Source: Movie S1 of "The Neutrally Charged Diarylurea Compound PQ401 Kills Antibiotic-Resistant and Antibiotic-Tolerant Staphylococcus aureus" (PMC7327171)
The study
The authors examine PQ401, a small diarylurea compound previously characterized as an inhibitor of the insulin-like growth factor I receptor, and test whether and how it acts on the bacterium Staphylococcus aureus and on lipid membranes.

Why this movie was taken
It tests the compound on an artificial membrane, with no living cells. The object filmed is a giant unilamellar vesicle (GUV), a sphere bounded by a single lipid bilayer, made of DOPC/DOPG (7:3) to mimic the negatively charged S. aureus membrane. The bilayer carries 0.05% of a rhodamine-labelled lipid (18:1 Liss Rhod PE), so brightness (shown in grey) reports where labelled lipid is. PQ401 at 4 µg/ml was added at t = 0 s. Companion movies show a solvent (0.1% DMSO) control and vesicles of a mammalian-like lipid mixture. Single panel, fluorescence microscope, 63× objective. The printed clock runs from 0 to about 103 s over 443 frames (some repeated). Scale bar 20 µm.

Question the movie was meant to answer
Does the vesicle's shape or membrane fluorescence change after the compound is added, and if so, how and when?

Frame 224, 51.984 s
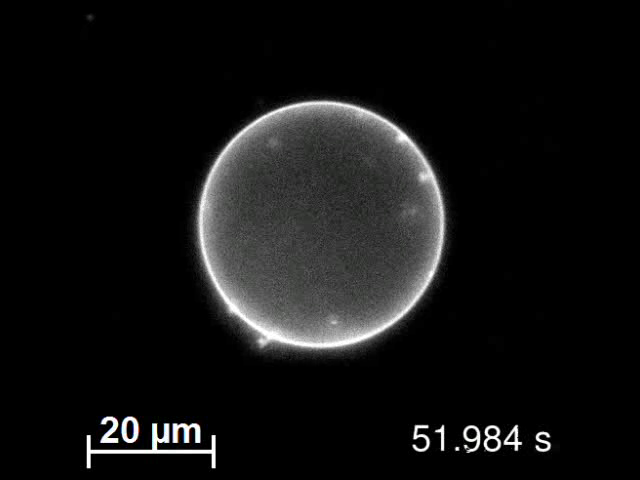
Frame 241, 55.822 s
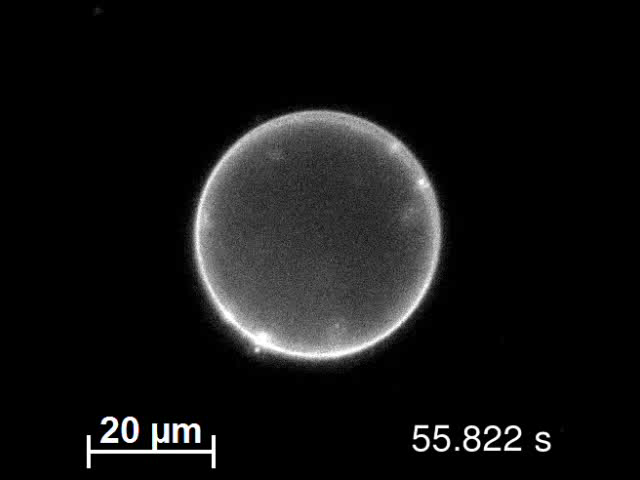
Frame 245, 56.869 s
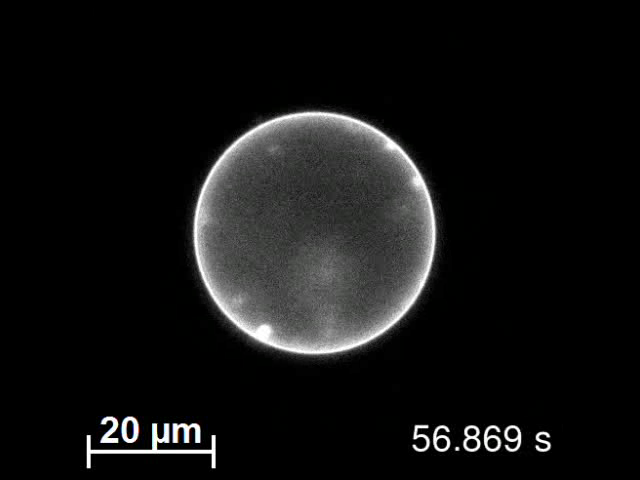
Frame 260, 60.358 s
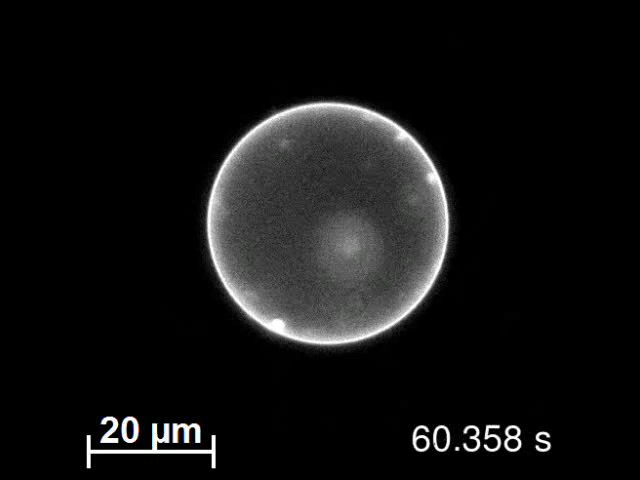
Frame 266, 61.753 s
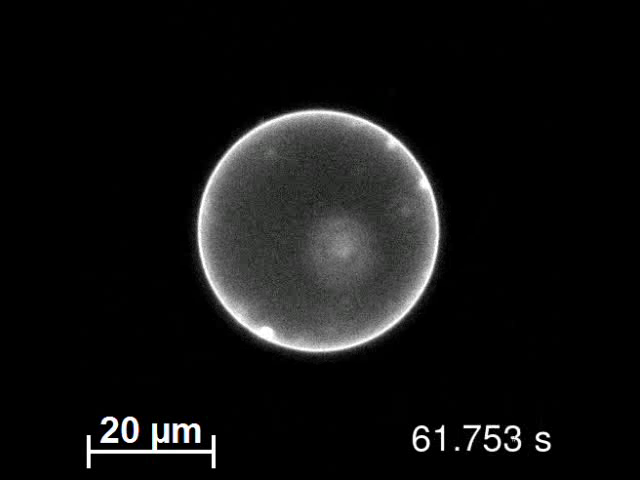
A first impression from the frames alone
One cycle of slow swelling and sudden contraction that the vesicle survives, long before final rupture. Seen: the closed sphere widens by about 2% between roughly 42 and 55 s, then returns to its starting diameter between 55.8 and 56.5 s and stays sealed. The outside haze disappears and a new out-of-focus patch appears at the same step. Known: osmotically swollen vesicles can vent through a transient pore and reseal. Inference: PQ401 may first admit solute or water, or add membrane area, and then trigger one resealing pore. The background mentions no osmotic imbalance, so the source of the swelling is unexplained. A vesicle that flattens and then releases could change its outline in the same way.

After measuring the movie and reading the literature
Vesicle widens 2%, snaps back, survives 43 seconds
In one bacteria-like lipid bubble exposed to PQ401, the outline slowly widened by about 2%, snapped back to its starting size within 0.7 seconds as light outside its edge vanished and a bright patch appeared, and stayed intact for another 43 seconds before bursting; whether it leaked at the snap was not tested.

First, what could not be tested. There is no lumen dye, no z-stack and no second PQ401-treated vesicle of this lipid, and the one matched solvent control is too defocused in its first 50 s to exclude a 2% change. So neither volume loss, nor resealing of a pore, nor PQ401 as the cause is shown.

The outline change itself is real, in 1 of 1 treated vesicle. The rim radius starts at 118.3 px, rises to 120.8-120.9 px by 55 s, and is back at 118.7 px by 56.5 s. Three edge definitions agree, and the step appears at all diameter orientations. The rim is equally sharp on either side, and the exposure at 55.82 s caught the upper-right rim moving. The vesicle keeps its starting radius for about 42 s and ruptures at 99 s. The main rise begins near 40 s; an earlier apparent rise at 30 s coincides with a jolt of the field.

At the step, out-of-focus light beyond the lower-left rim disappears, the rim band dims, and a diffuse patch appears inside the outline, while total light ends within 1%. Light was redistributed, not lost. I slightly favour surplus membrane, held as flattening and a bulge outside the focal plane, collapsing into a lipid patch (about 45%). That is inference, and some measurements go against it: the outside haze peaked before the radius did, and the patch held only 1.1% of the light at first, then kept growing to 3.7% at constant radius.

A resealing pore remains nearly as likely (about 37%). Apparent area strain of 3.6-4% is near the roughly 5% that bilayers tolerate, and sucrose inside with glucose outside is the setting in which nystatin produces transient tension pores. But the bath was made slightly stronger than the lumen, no second swelling followed, and venting alone explains neither haze nor patch. Adhesion and release gets 10%, focus 8%.

The three cholesterol vesicles show no cycle.

The paper reports aggregates at about 45 s and rupture at about 100 s; Fig. 2B shows 0, 45 and 102 s; neither mentions the size cycle or the step at 56 s. The nearest known work, nystatin on sugar-filled vesicles, and osmotic swell-burst cycles make this an unreported detail of a known kind, in one vesicle, with its cause unresolved.

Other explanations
1. Swelling to the stretch limit, then one transient pore that vents and reseals (the first reader's reading), about 37%. For: 3.6-4% apparent area strain is close to the ~5% tolerance cited in PMC4197780; sub-second drop; return to the starting radius; the rise slows before the drop (0.16 then 0.04 px/s), as a membrane growing tense might; sucrose inside with glucose outside is the arrangement in which nystatin pores cause transient tension pores. Against: no pore seen; no lumen dye; bath not hypotonic as made; no second cycle, although solute influx should continue; venting alone explains neither the outside haze nor the patch. A mixed event (pore plus membrane folding) lies between the two. 
2. Adhesion spreading on the well bottom, then release, about 10%. For: vesicles were settled on the plate, and the final rupture leaves a spread annulus. Against: no contact footprint visible before rupture, though one widefield plane could miss it. 
3. Refocusing or operator movement, about 8%. For: the field is jolted repeatedly, frame 128 has a doubled rim like 240/241, frames 60-90 are defocused, and S2 shows that focus can shift a fitted edge by about 2%. Against: equal rim width on both sides, three agreeing edge measures, surface spots still recognisable after the step with shifts of only a few px, and a lasting new patch.

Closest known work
Nearest: PMC5082891 (opened, matching passages): nystatin on giant vesicles with sucrose inside and glucose outside gives protrusions, transient tension pores and ruptures, explained by size-selective pores. Same: sugar arrangement, membrane-active drug, a survivable event that can precede rupture. Differs: nystatin forms defined pores and leakage is seen as lost phase contrast; here leakage is untested. What is left as new: only that such a one-off outline cycle, with a patch appearing, was filmed with PQ401, in one vesicle. 
PMC4197780 (opened, matching passages): swell-burst cycles in a hypotonic bath, repeated and damped, area tolerance about 5%. Same: slow expansion, sudden recoil, survival. Differs: imposed gradient, many cycles, phase-separating lipids. 
PMC10859933 (opened, matching passages): deflation makes membrane invaginations that act as area reservoirs and may pinch inward. Same: excess membrane stored in inner buds. Differs: imposed osmotic steps, no drug. 
PMC6081385 (listing only, not opened): charged electroformed vesicles make inward nanotubes on deflation. 
Daptomycin area expansion followed by lipid-aggregate extraction is a lead from memory; searches did not return it, so it was not tested.

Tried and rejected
Defocus as the whole cause: unlikely given equal rim width on both sides and three agreeing edge measures. Duplicate or spliced frames: repeats identified by near-zero frame difference; 240/241 are one exposure, and the step spans consecutive 0.35 s clock readings. First control fit was captured by interior light and scale bars; replaced by a local edge fit. Absolute displacement at the contraction not used, because the field is repeatedly recentred or jolted. Loss of lipid to the bath at the step: not supported, total light ends within 1%, though the display may be non-linear, under 1% of pixels are saturated, and light falls by a further 12% or so by frame 420. Sustained osmotic influx as sole cause: weakened, not excluded, by the flat radius after 57 s. Match of lost area to patch light: dropped as evidence, because patch light starts at 1.1% and goes on growing at constant radius. Part of the 30 s rise discarded because of the frame-128 disturbance.

